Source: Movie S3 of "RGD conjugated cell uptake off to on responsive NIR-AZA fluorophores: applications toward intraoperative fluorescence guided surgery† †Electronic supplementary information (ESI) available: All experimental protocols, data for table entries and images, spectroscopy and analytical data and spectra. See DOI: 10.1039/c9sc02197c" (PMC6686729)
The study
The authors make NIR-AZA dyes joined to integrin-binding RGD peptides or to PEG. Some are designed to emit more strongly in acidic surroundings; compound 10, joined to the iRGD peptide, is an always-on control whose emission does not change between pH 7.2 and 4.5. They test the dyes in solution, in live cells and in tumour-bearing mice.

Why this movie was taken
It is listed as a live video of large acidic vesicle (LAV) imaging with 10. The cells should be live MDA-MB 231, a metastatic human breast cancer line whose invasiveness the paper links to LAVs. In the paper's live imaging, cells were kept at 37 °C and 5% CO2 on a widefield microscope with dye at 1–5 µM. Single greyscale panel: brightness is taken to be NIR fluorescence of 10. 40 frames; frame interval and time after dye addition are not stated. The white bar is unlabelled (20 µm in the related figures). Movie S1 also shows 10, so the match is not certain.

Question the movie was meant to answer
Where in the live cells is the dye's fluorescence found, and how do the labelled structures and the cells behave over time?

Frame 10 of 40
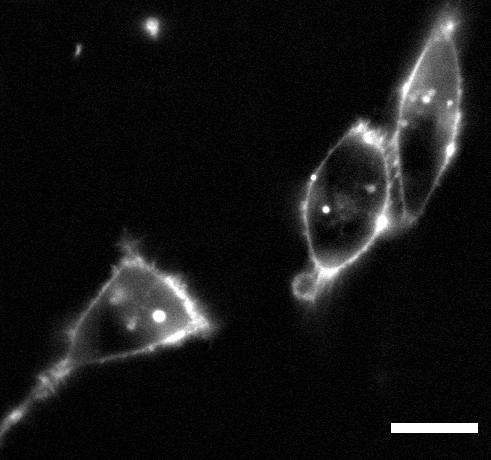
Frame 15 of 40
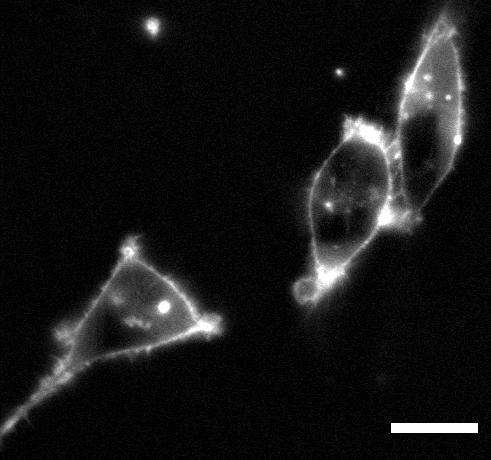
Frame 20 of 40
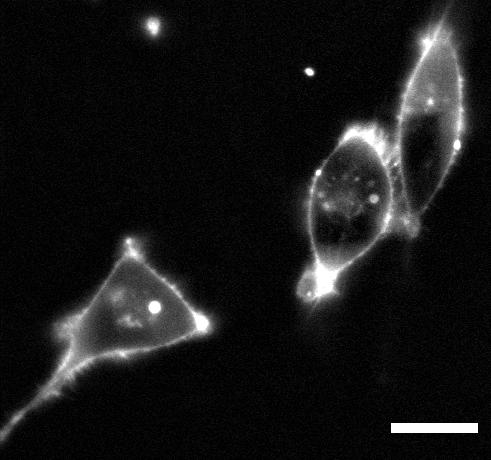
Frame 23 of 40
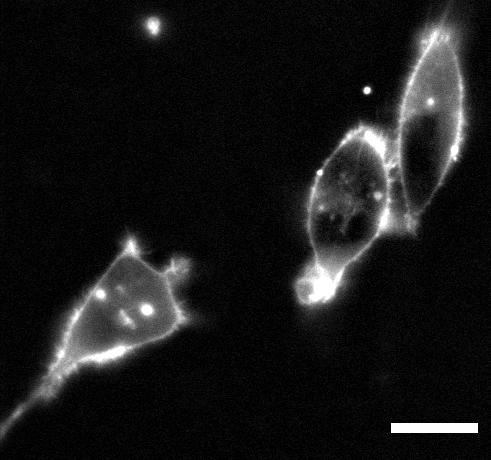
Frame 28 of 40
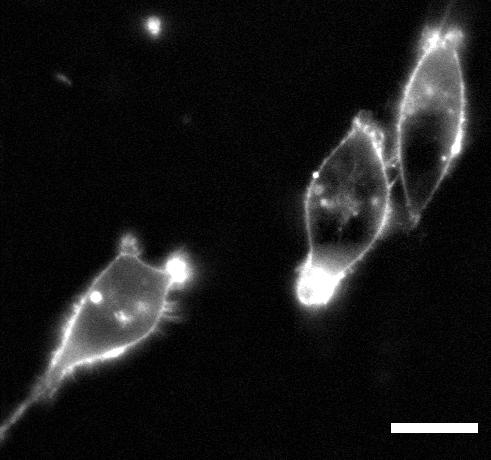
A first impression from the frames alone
The two large vesicles swap visibility as the leading corner lets go, as if the cell body rolls. In the frames: the flank vesicle blurs at frame 7 while the cell becomes a wedge. It is round again in frame 23, the frame in which the leading corner has retracted sharply. The central vesicle blurs in frame 24, just after. The interior haze over the dark area changes over a similar period. The notes explain each loss as separate movement in depth. Inference: one mechanical event could cause both, with the cell body tilting or rolling about its long axis when an adhesion releases, so that one side enters the focal plane as the other leaves it. This would make vesicle visibility a readout of cell mechanics rather than trafficking. Two coincidences are suggestive, not proof.

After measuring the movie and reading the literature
Vesicles blur near shape changes; rolling unproven
In one moving cancer cell, one of two bright vesicles twice changed sharpness in the same frame as a large move of the cell's front corner, but the claimed swap between the two happened only once, similar blinking occurs in another cell without obvious corner release, and no measurement of depth exists to show that the cell rolled.

The deciding test cannot be run: one focal plane gives neither depth nor tilt, so rolling is untested.

The lone cell has two saturated vesicles about 3 µm wide and 11 µm apart. Both lose sharpness as described: the flank one between frames 6 and 7 (107 to 34), the central one between 23 and 25 (79 to 20); a flank object is sharp again in 23 (26 to 87). A broad mound remains each time, and fixed debris keeps its width, so this is local defocus, not a stage jump.

The swap itself was counted once. At first both vesicles are sharp; at frame 7 only one goes; frames 23-24 give the single exchange; by 36-40 both are dim. The traces are uncorrelated (r 0.06; step r 0.10). The frame-23 object may be another vesicle: it is oval and at first smaller.

The link to the corner is mixed, and one added test went against my first reading. The corner retracts over frames 18-26; frame 23 is its first or second largest step at all 12 settings. Flank change size follows corner step size (r 0.29-0.58, p 0.0014-0.045), while central change does not (r 0.02-0.26, p 0.07-0.44). The interior haze of this cell steps up in the same two frames. This speaks for some coupling of flank visibility to shape. But the test is post hoc, in one cell, and rests mainly on two frames, and the frame-7 corner step is an extension, not a release, and weakens at strict thresholds.

Against a general rule, the flank place re-sharpens at 17-18 with the corner still (though it fades at 19 as retraction starts), and it fades over 32-37 with the corner nearly still and no return of the central vesicle. In Movie S4, two vesicles of one rounded cell make 16 large sharpness steps, 14 of them with centroid shifts under 3 px, sometimes one sharp while the other is blurred. That is blinking rather than a steady swap: r is -0.34 early and 0.08 overall. It is a different dye and only one cell.

So movement in depth is the inferred cause; whether shape change carries the contents (about 45%) or vesicles wander alone (about 35%) is not resolved, and a rigid roll is about 10%.

The paper uses Movie S3 only to show vesicle sizes; Figs 5, 6, S5 and S6 show no such dynamics. Cell-body rolling is established by 3D imaging in fish keratocytes (PMC6050267). What is left as new is a timing coincidence in one cell, worth a z-stack but not a claim.

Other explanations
1. Rigid roll/tilt at corner release, about 10%. For: one exchange at 23-24 during retraction; flank timing and haze. Against: frame 7 is one-sided and on an extension; central change not linked to corner step and comes about 5-6 frames after retraction starts; no exchange at 32-37. Not decisive: separation stays 11.3-11.4 µm, but a 10-15 degree tilt shortens it only 2-3%; the cluster between them stays sharp (48.7, 46.3, 46.7), but an axis through it would do that. Central-corner level r 0.91, p 0.025 is for, though both traces mainly fall once.
2. Emptying or fusion, about 5%: broad mound left, and central re-sharpens briefly at frame 28 (17 to 36).
3. A different vesicle appearing at frame 23: perhaps 30%, compatible with any of the above; it would end the swap.
4. Global focus drift or display artefact, under 2%: debris width constant at both events.

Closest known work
Nearest opened: PMC6050267 (passages). Same: cell-body rolling, with rear detachment suggested as its drive; it cites earlier bead work and says tumour cells of keratocyte-like shape might roll. Differs: fish keratocytes, continuous rolling, shown in 3D. Abstract only: PMC12582641 (keratocyte body rotation), PMC3972233 (nuclear oscillation in glioma cells), PMC4630642 (out-of-focus patterns in epifluorescence report depth over 4 µm). Left as new: only a two-frame timing coincidence between a vesicle's blur and corner steps in one MDA-MB 231 cell.

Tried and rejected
Global defocus. Splice/repeat. Membrane edge steepness as tilt readout: upper left 0.176 to 0.167 (6-7), 0.176 to 0.180 (23-24); front 0.150 to 0.126 and 0.150 to 0.125, i.e. a softer front at both events, which could favour a front tilt, but front values range 0.124-0.159 over the movie, so inconclusive. Moment-based debris size was noisy and replaced by a fit. S4 left-right anticorrelation: r -0.34 over frames 22-42 but 0.08 over all frames, so S4 shows independent blinking, not a steady swap. I withdraw my earlier statements that the corner was still at frame 19 (the flank spot is lost there as retraction begins, -3 to -6 px) and that this is simply an imaging artefact. Tracker positions after blurring are loose.

